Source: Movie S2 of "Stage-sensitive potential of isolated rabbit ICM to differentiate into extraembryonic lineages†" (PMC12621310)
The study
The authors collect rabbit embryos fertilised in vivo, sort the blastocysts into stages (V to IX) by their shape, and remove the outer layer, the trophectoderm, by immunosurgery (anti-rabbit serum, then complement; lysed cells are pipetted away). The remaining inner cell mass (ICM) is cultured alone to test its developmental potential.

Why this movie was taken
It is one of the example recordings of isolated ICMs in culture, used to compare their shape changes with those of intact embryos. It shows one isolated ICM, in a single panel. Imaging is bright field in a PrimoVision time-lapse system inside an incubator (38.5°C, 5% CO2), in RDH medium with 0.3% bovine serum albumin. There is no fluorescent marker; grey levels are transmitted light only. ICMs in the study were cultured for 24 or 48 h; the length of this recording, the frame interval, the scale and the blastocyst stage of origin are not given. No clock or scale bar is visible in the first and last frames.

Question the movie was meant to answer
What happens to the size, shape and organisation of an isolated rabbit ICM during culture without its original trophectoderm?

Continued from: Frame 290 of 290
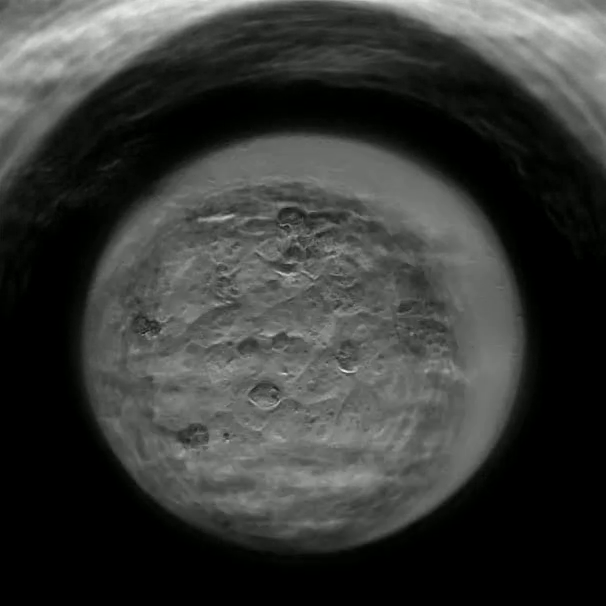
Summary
The isolated rabbit ICM starts as a solid, irregular mass (frame 1), rounds up by frame 38, and becomes a fluid-filled vesicle. A translucent compartment opens off-centre by frame 48 and is a broad lumen by frame 82. Its outer cells have probably formed a junction-sealed epithelium that pumps ions inward, with water following, as trophectoderm does in intact blastocysts. Pressure then stretches the wall into thin facets.

Growth is a sawtooth: gradual filling over several frames, then loss within one or two. Sudden losses recur from frame 53 to the end, for example at 61, 83, 98, 102, 108, 114, 138 and 146. The deepest, at 130 and 158–159, nearly halve the projected area; that at 183 removes over a third. Recovery takes about five to seven frames each time. The vesicle nearly fills the well by frame 197, leaks briefly at 206 and 222, and collapses again at 264–265, 277 and 289. Junctional leaks, probably with actomyosin contraction, best explain this. At frame 290 it is partly deflated but coherent, with about seven times its starting projected area.

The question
Without its original trophectoderm, this ICM rounds up, cavitates and expands. Projected area rises roughly ninefold before the well limits it (frames 1, 82, 121, 157, 197). Shape goes from irregular to near-spherical, and organisation from a solid mass to a thin wall around a lumen, with repeated collapse. The supplement labels this recording type A, "blastocyst"-like cavitation, which fits the single, lopsided cavity of frames 82–114.

The movie answers size and shape clearly, apart from uncertain volume once the well constrains the vesicle. It answers organisation only partly. Bright field cannot tell trophectoderm from primitive endoderm or another epithelium, no compact new ICM is resolved, and trophectoderm cells surviving immunosurgery cannot be excluded. One example cannot show how typical this is: the paper's type B "halo" ICM (Movie S3) stays much smaller, with a dark centre and paler rim, over about 49 h on its own clock.

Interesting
1. Collapse is sudden and recovery repeatable (frames 129–137, 157–165, 182–188). Junctions may fail above a tension threshold and reseal. In thawed human blastocysts, fewer trophectoderm cells per area go with more frequent contractions (PMC6334947), so a thin, sparsely populated wall could be prone to this. If frames are about 10 minutes apart, as in Movie S3, refilling takes about an hour. I am confident of the cycles, less so of the cause. Dextran leakage with live junction and myosin imaging would locate the breach; ouabain should slow refilling, while myosin inhibition would test contraction's role.

2. Tapered cells converge on a persistent granular group (frames 226–268), becoming petal-like in the collapsed wall at 264–265. This could be an extrusion rosette around dying cells, or borders gathered around trapped debris. I am moderately sure they are cell borders, unsure about extrusion. Membrane labelling, cleaved caspase-3 staining and confocal sections would test this.

3. No compact inner mass is resolved as the wall expands (frames 197–290), whereas the intact embryo of Movie S1 shows a dark ICM for a long time beside its cavity. Thicker tissue on one flank at frames 82–114 may have been an inner mass that later spread, died or left focus. Most cells may instead have joined the epithelium. Confidence is low. CDX2, SOX2 and GATA6 or SOX17 staining with three-dimensional imaging would decide; labelling trophectoderm before immunosurgery would reveal carry-over.

